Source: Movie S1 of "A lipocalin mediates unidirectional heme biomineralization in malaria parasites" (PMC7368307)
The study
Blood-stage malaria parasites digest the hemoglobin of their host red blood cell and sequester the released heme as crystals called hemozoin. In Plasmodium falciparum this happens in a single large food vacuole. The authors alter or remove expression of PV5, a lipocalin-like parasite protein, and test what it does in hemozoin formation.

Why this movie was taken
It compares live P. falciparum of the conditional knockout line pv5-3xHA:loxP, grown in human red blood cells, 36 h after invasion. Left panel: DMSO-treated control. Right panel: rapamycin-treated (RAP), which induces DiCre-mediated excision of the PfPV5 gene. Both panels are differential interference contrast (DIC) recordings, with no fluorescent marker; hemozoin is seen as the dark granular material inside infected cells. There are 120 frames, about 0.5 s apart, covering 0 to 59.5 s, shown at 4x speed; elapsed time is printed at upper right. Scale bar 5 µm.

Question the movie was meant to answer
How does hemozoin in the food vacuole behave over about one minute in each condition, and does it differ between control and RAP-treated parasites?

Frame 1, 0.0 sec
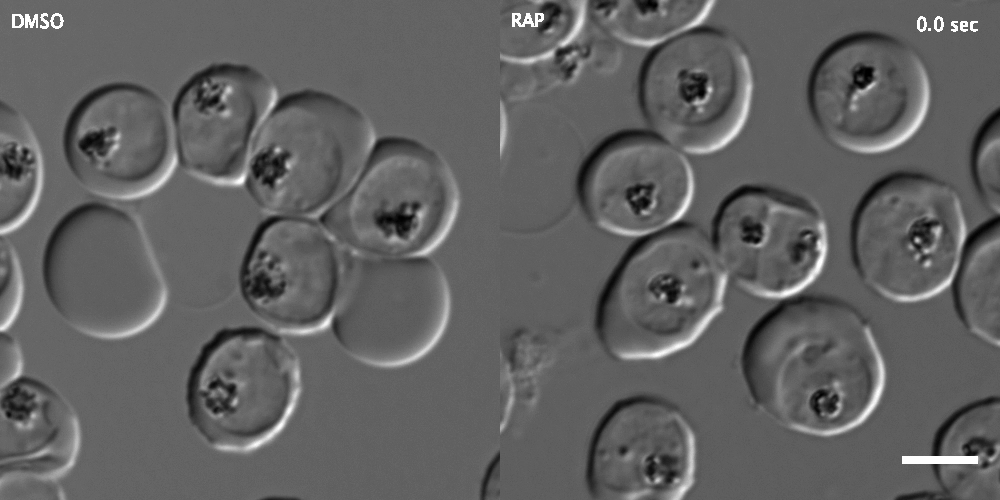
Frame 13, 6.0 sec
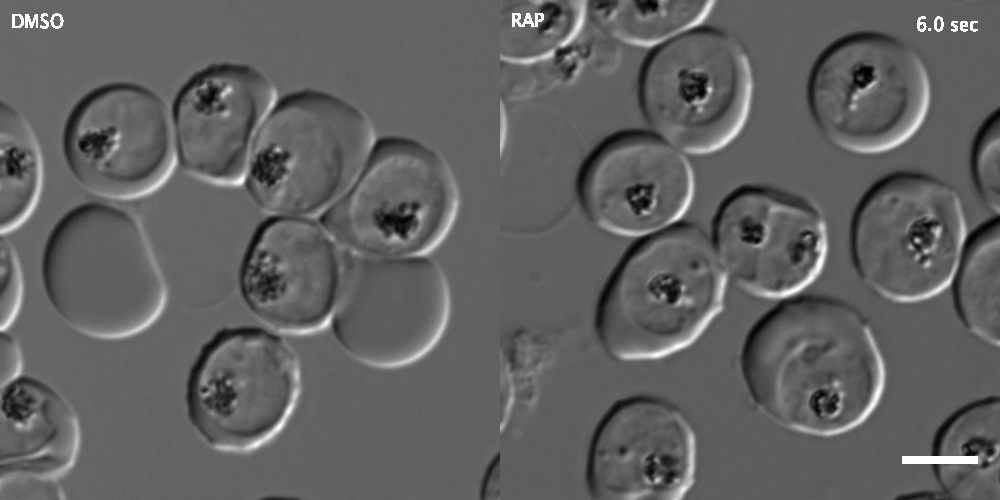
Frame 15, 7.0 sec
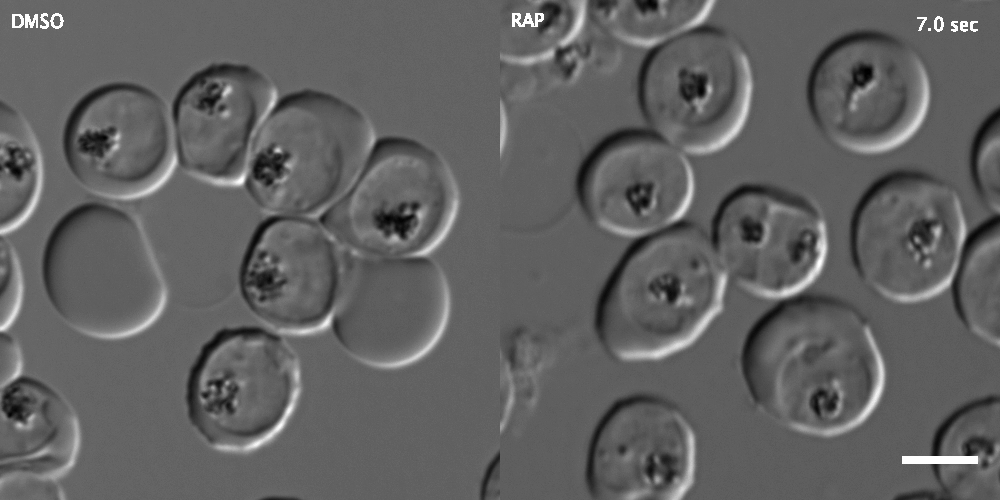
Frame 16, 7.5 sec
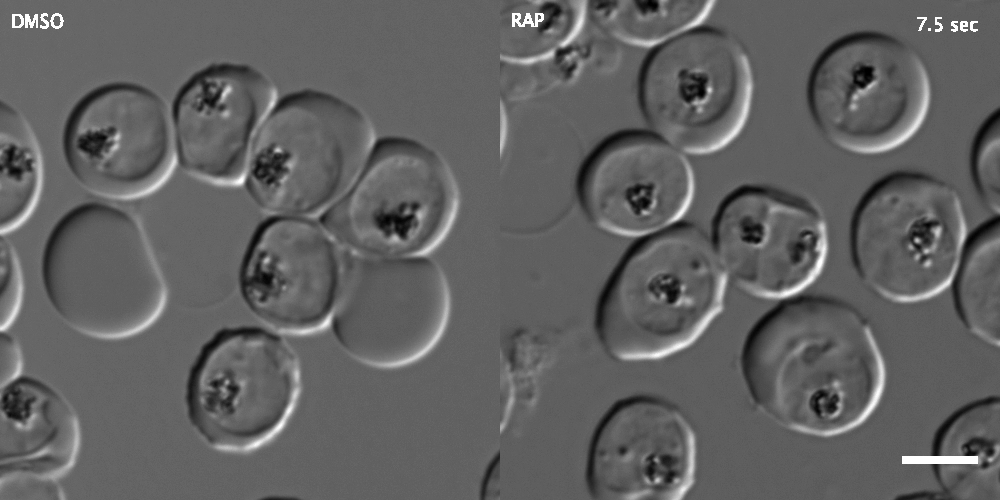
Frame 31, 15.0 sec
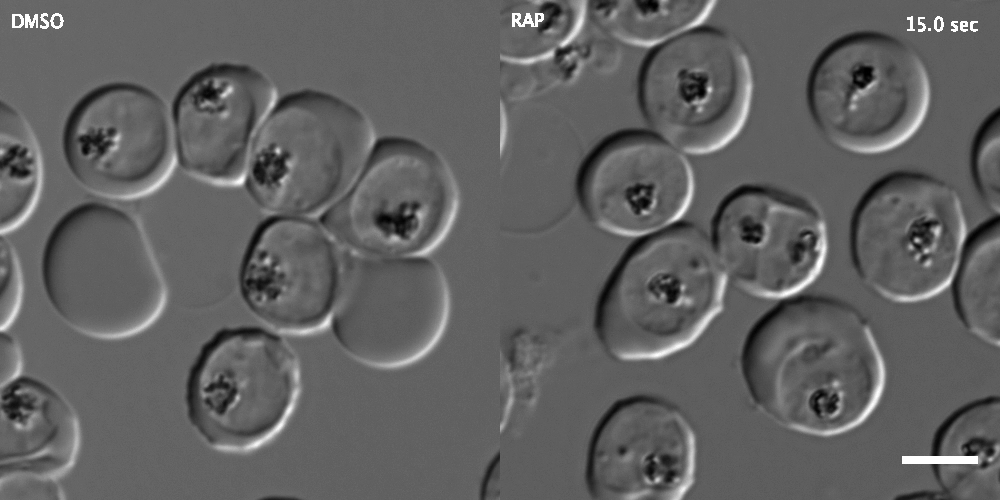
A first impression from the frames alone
RAP-treated hemozoin neither mixes nor turns as a unit. Seen: each cluster keeps its internal gaps and its direction for 59.5 s, apart from shared focus change. Established: a micron-scale aggregate free in watery fluid should rotate visibly within this time. Inference: crystal-to-crystal attachment alone is not enough. The cluster is probably also wedged against or attached to the vacuole membrane, or held in a gel. That points to a crystal-membrane or vacuole-size defect as well as a crystal-crystal one.

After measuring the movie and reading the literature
Pigment clumps in PV5-lacking parasites are held still
In one movie of malaria parasites lacking PV5, all nine heme-crystal clumps measured kept their inner pattern and turned less than four degrees in about 50 seconds, which suggests something holds them in place as well as sticking their crystals together, but what holds them was not tested.

What holds the pigment still was not tested: there is no membrane marker, tomography or vacuole-release experiment. What can be tested is whether the clumps move.

They barely do. Malaria parasites store heme as crystals that normally twirl in the food vacuole. In the PV5-deleted (RAP) panel, all nine clumps measured stayed within 3.6 degrees of their starting direction relative to the host cell, and an imposed 10-degree turn was recovered. Over 30 s their pattern correlation was 0.94-0.98; in seven of eight controls it was 0.27-0.80. A one-frame blur and slow focus drift do not explain this.

Three measurements limit the contrast. One control clump is nearly still, with an angle range like the RAP clumps, although it flickers more. Three RAP clumps have local correlations down to 0.74-0.78, perhaps from focus. And no control shows a rigid clump tumbling, because mobile controls rearrange instead; the expected free turning is calculated, not seen.

The RAP panel is not frozen: four small inclusions moved 19-43 nm in 2.5 s, against 7-13 nm for clumps and 4 nm for outside debris. Their smaller size contributes. Cultures also mature normally.

A free sphere of this size in water should turn 160-300 degrees in 40 s; drag alone would need thousands of times water's viscosity. So crystals sticking together is probably not enough, as the first reader argued. This is inference.

The proposed membrane or vacuole-size defect is allowed but not shown. For it: purified aggregates mirror the vacuole's shape, and one acid-dye image shows a clump to one side of a crescent. Against a tight fit: RAP clumps are often irregular and mostly smaller in outline than controls, with one overlapping, and the dye image shows free space. A gel-like lumen is a serious rival.

The source paper already reports the loss of motion, 87% of DMSO versus 25% of RAP parasites moving, and suggests fused branched crystals; 96.1% of RAP crystals are branched. One RAP parasite in four therefore still moves, so no claim here extends beyond the nine still clumps. In the passages read the paper does not separate mixing from rotation. Tomography of normal parasites is consistent with nucleation at the vacuole membrane. No report of anchoring after PV5 loss was found among open papers.

What remains is an angle bound and a physical inference that sharpen a published result. A membrane marker, and clumps watched after gentle vacuole release, would decide.

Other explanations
1. Gel-like or very viscous lumen (about 25%). For: holds irregular clumps without contact; authors cannot exclude altered vacuolar matrix; more intraparasitic hemoglobin after RAP, but also in RAP-treated WT. Against: nothing measured; dye still enters.
2. Loss of an active drive as sole cause (under 10%). Against: heat alone should turn a free clump (calculation).
3. Dead or fixed parasites (about 5%). Against: inclusions jiggle; RAP cultures mature normally and re-invade, SI Fig. S5A-C, with multiplication reduced to 4.6 vs 7.6; vacuole acidic at 36 h. Jiggling alone does not prove life.
4. Focus, display or frozen-frame artefact (under 3%). Against: frames differ, imposed rotation is recovered, controls change.
5. Fusion alone with a free clump (about 5%). Against: 9/9 fail to turn. For: out-of-plane turning is not measured directly, but would change the image.
6. Normal cell-to-cell variation (low as full cause). For: D4 is nearly still, and the paper scores 13% of DMSO parasites as not moving. Against: 9/9 versus 1/8 here and 87% versus 25% moving in the paper.

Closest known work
Nearest: PMC7368307 (opened, source): same movie, same loss of motion, explained by fusion of branched crystals. Left as new: an angle bound for nine clumps relative to host cells and the inference that fusion alone would not stop turning.
PMC11363319 (opened): cryo-tomography of normal parasites, large crystals central, small ones apparently nucleating at the periphery; makes membrane contact plausible; no PV5 loss, no motion.
PMC3720957 (opened): cites membrane around hemozoin in vivo; synthetic crystals; no live motion.
PMC10101031 (opened): lists PV5 as needed for hemozoin formation; no crystal-motion result found.
PMC6859308, PMC8359613, PMC10974218 (opened by keyword): no crystal-motion result found.
PMC3396484 (oriented nucleation at the vacuole membrane): tried, not open.
Literature searches here found no report of hemozoin anchored after PV5 loss; the search covers only open papers' titles and abstracts.

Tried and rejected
Frozen or repeated frames: rejected. Drift hiding or creating rotation: rejected by host registration, host angles at most 1.0 deg. Grain exchange in RAP: none clear; lowest local correlations 0.74-0.78 are reported as a limit. Gradient-based displacement replaced by template tracking, unreliable at low contrast. Net rotation of mobile DMSO clusters: not interpretable because the pattern rearranges. RAP vacuole outline from DIC: no boundary visible.

